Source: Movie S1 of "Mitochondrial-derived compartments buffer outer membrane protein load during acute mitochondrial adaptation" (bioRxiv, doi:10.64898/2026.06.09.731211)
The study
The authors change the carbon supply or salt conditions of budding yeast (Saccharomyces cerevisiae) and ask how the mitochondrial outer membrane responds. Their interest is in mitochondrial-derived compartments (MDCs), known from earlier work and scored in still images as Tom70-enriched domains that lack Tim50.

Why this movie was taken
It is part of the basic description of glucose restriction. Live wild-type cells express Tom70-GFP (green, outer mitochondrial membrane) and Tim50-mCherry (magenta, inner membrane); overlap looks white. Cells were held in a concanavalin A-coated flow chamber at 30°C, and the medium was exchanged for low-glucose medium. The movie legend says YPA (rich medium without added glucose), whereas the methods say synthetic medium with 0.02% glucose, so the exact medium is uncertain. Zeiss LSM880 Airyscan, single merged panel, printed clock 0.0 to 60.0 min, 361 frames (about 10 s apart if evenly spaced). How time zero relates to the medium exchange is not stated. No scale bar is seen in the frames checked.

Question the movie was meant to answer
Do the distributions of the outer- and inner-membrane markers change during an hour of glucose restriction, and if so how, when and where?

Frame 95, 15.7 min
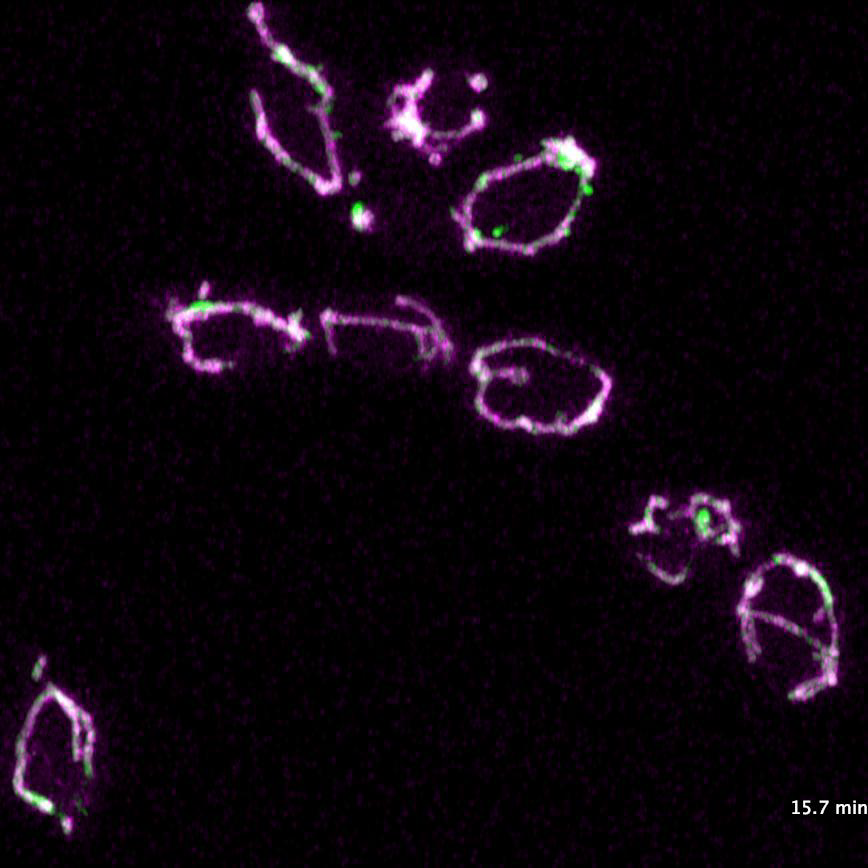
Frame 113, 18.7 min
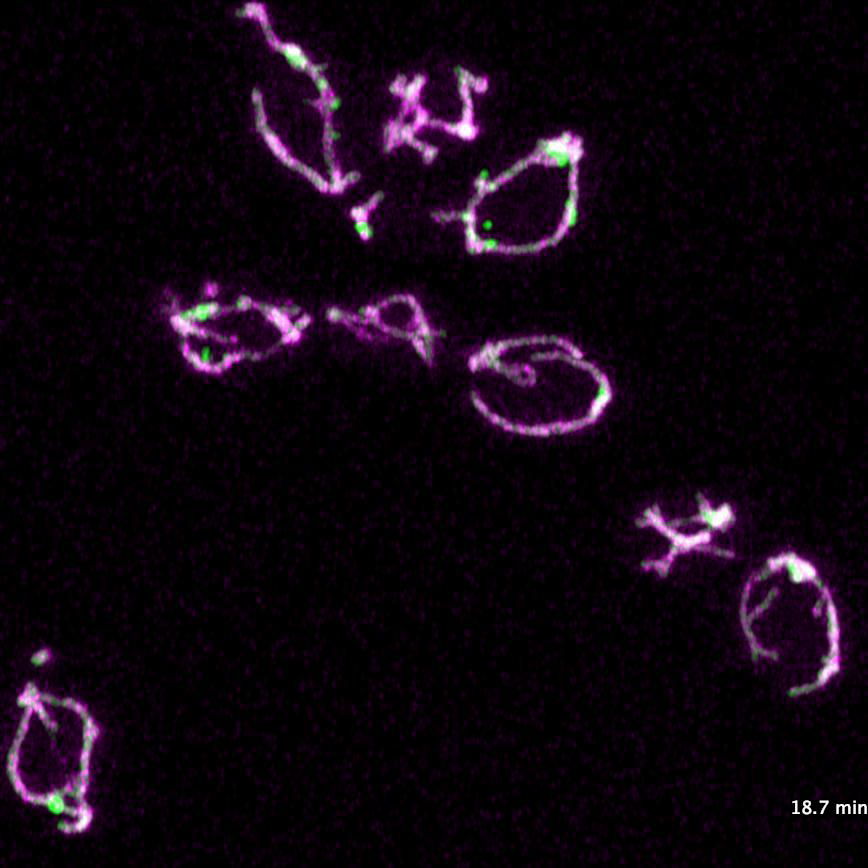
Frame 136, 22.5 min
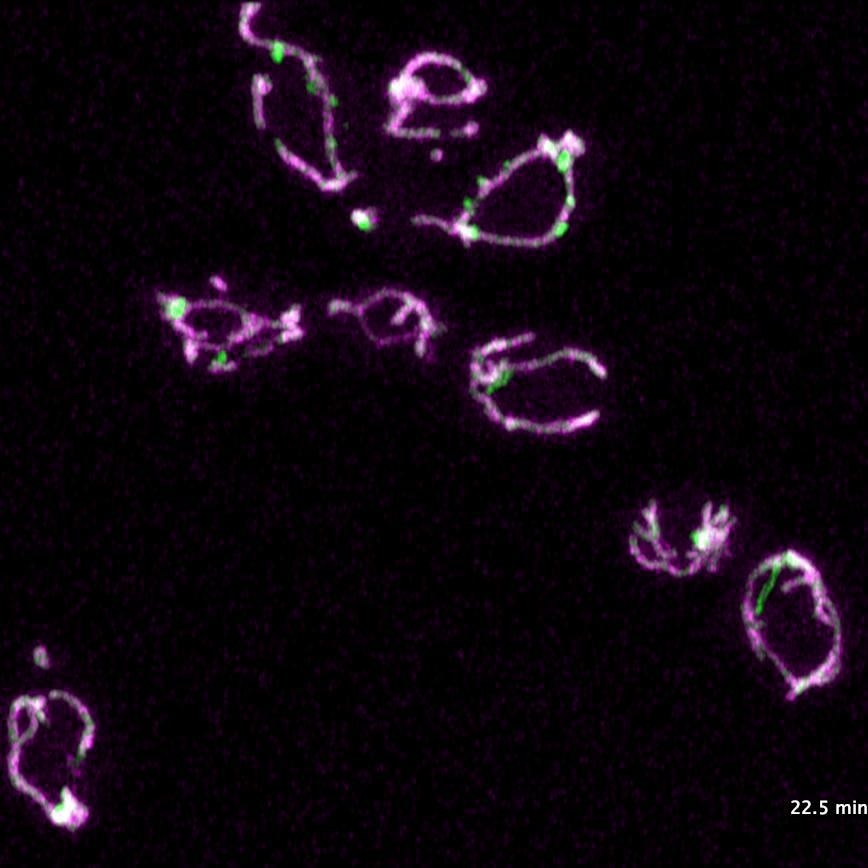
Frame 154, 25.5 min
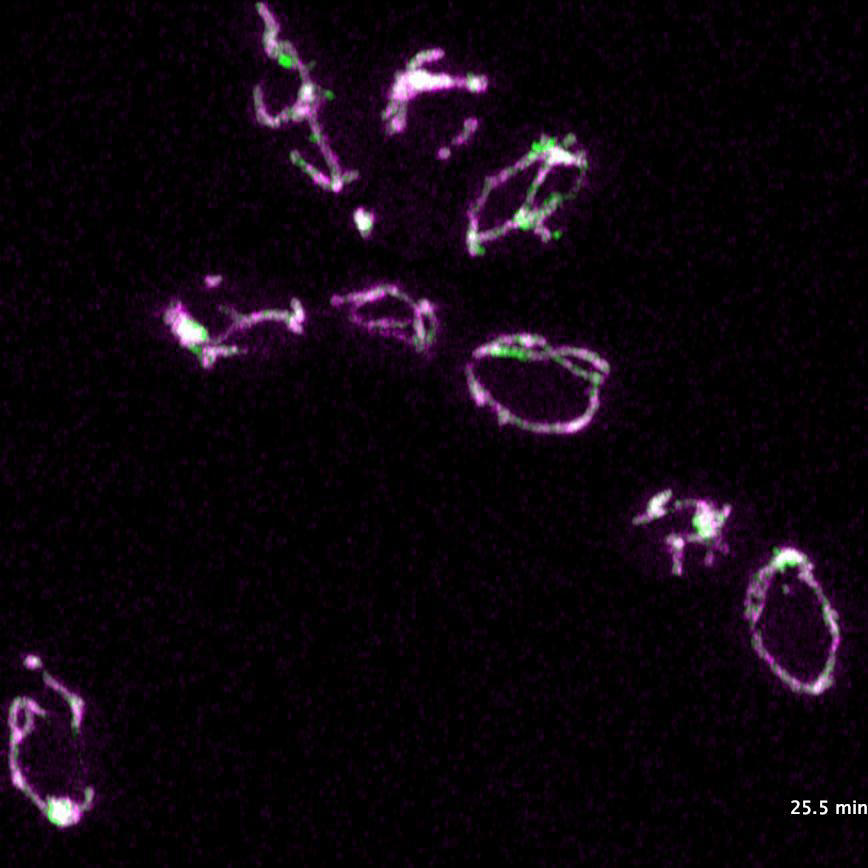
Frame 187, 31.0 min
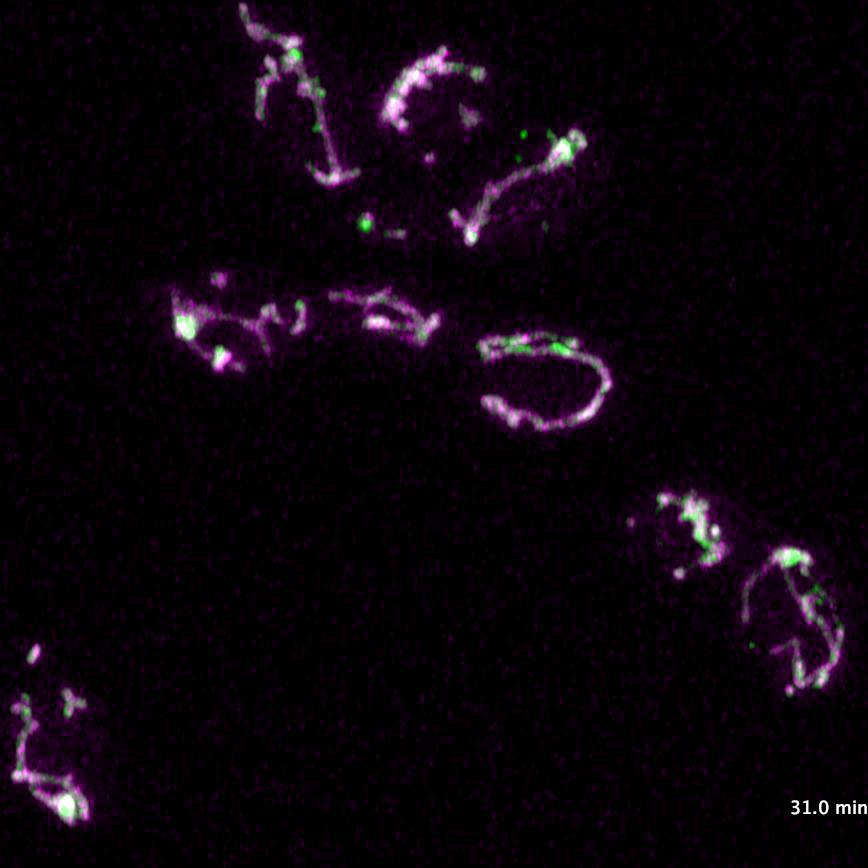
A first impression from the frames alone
A compact Tom70-rich domain is drawn out into a thin, Tim50-poor outer-membrane strand that retracts and re-forms. Frames: the polar Tom70 patch spreads along the cortex, becomes a thin inward strand about a third of the cell's length beside a both-marker tubule while the patch fades, then kinks, curls and shortens. A strand reaches in again at about 27–28 min. Established: MDCs are usually scored as round or cup-like domains. Inference: outer membrane without detectable inner membrane may extend as a flexible tubule, pulled by a motor, actin or an ER/vacuole contact, and round up again. If so, strand and compact domain are two states of one compartment. A flat domain turned edge-on is the main alternative.

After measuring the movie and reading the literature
Outer-membrane domain forms a strand, then disconnects
In one starved yeast cell, a patch of mitochondrial outer membrane lacking the inner-membrane marker becomes a thin bending strand for about three minutes, loses its visible link to the patch and disappears, which fits the elongation stage the authors already describe for this movie.

Mitochondrial-derived compartments (MDCs) are pieces of mitochondrial outer membrane that gather proteins such as Tom70 and leave out inner-membrane proteins such as Tim50. The first reader saw one drawn out into a strand that retracted and re-formed, and proposed that strand and compact body are two states of one compartment.

What fails comes first. Retraction is not shown: the strand is continuous with the pole in 3 of 3 tested frames up to 147, but in 3 of 3 frames from 148 to 150 the line between them is dark, leaving an isolated rod that is gone at 151. It may have broken, or its base may have left focus; without depth information the two cannot be separated. The patch dims only about 12% while the strand is out, with clipped pixels and no positive link to strand length, so membrane transfer is not demonstrated. The supposed second extension is short, lies against the bright pole and contains more red.

The strand itself is real, in one cell. A Tom70-rich, Tim50-poor patch slides along the cortex and from frame 131 reaches inward as a thin, swinging, hooking line, up to about a third of the cell. Over 20 frames its red exceeds its flanks by a median of 1.5 and at most 13 units, whereas an ordinary tubule beside it, equally wide and dimmer in Tom70, exceeds its flanks by 47-73. Bleaching or unequal display cannot explain that. An edge-on sheet is not excluded.

How common is it? With a strict detector, Tim50-poor elongated objects last three or more frames in 4 of 10 cell boxes and 16-20 frames in 2 of 10; 6 of 10 show none. In another cell a segment is followed by a compact blob, and in the cell studied a round Tom70 body occupies the same pole from about frame 200. That this is the same membrane is inference. Nothing here tests motors, actin, ER or vacuole, and there is no second movie or glucose-replete control.

The source paper states of this movie that Tom70 foci elongate and mature into spheres; its still images of glucose-restricted cells show foci or round bodies. Outer-membrane-only protrusions are known in plants and force-drawn ones in mammalian cells. The MDC ultrastructure paper cited by the source could not be opened. What remains is shape detail from one cell: a good illustration of a reported intermediate, not a new phenomenon.

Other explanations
Decisive tests that cannot be run here: volumes, a second OMM marker, actin or organelle markers.
1) Strand breaking, or its base leaving focus (about 0.6 for the end of the episode). For: gap in 3 of 3 frames, 148-150. Break and focus cannot be separated without z.
2) Flat disc or cup seen edge-on (about 0.2). For: width unresolved; starts as a cortical plaque; the 144-145 hook could be a cup edge. Against: about 6 px wide in most interior frames with changing direction and no face-on view; the 136 and 146 values of 9 and 13 px are wider, 146 being contaminated by the cap.
3) A pre-existing cortical arm peeling inward rather than growing (about 0.4, compatible with the main reading). At 130 an arm already runs down the left cortex.
4) Ordinary mitochondrion with dim or bleached Tim50 (below 0.03). Adjacent tubule positive; whole-cell red falls only from about 105 to 94.
5) Channel timing, codec or display artefact (below 0.05). No displaced red copy; red ripples beside the strand look like chroma compression noise.

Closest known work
Nearest opened: the source paper PMC13278180 (read by DOI in passages): same movie, foci elongate then become spheres. Left over as new: shape detail of one strand (interior, bending, shortening, disconnecting in 1 cell).
PMC4713473 (opened): Arabidopsis outer-membrane protrusions without matrix marker, seen live, vesicles pinching from the tip. Differs: plant, lasting seconds, no MDC.
PMC10998583 (opened): mammalian cells, force decouples the membranes and draws out OMM-only tubules; thin tubules can disconnect or retract. Differs: mammalian, optogenetic force.
PMC4889329 (opened at keywords): original MDC paper; no passage on elongated domains matched. PMC13605720 (short record only): Yme1 and MDCs, nothing on strands.
Not opened: Wilson et al. 2024b, J Cell Biol 223:e202307035 (cited by the source; guessed ids failed). From memory its abstract describes membrane extensions that repeatedly elongate, coalesce and invaginate in MDC biogenesis. A lead, not a test.

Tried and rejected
First crop missed the pole and was redone. The channel-swapped detector (307 against 13,721 hits) is no null because red is displayed brighter; the adjacent tubule served instead. A Tom70 budget between patch and strand fails because of clipping and mask overlap. Interior and polar box sums do not settle where the rod went. Profiles at 138, 146 and 150 are contaminated by neighbours. The loose detector's extra clusters include cortical segments, so counts now rest on the strict one; its cell boxes are rough and cell C has 22 scattered hits but no run of 3.

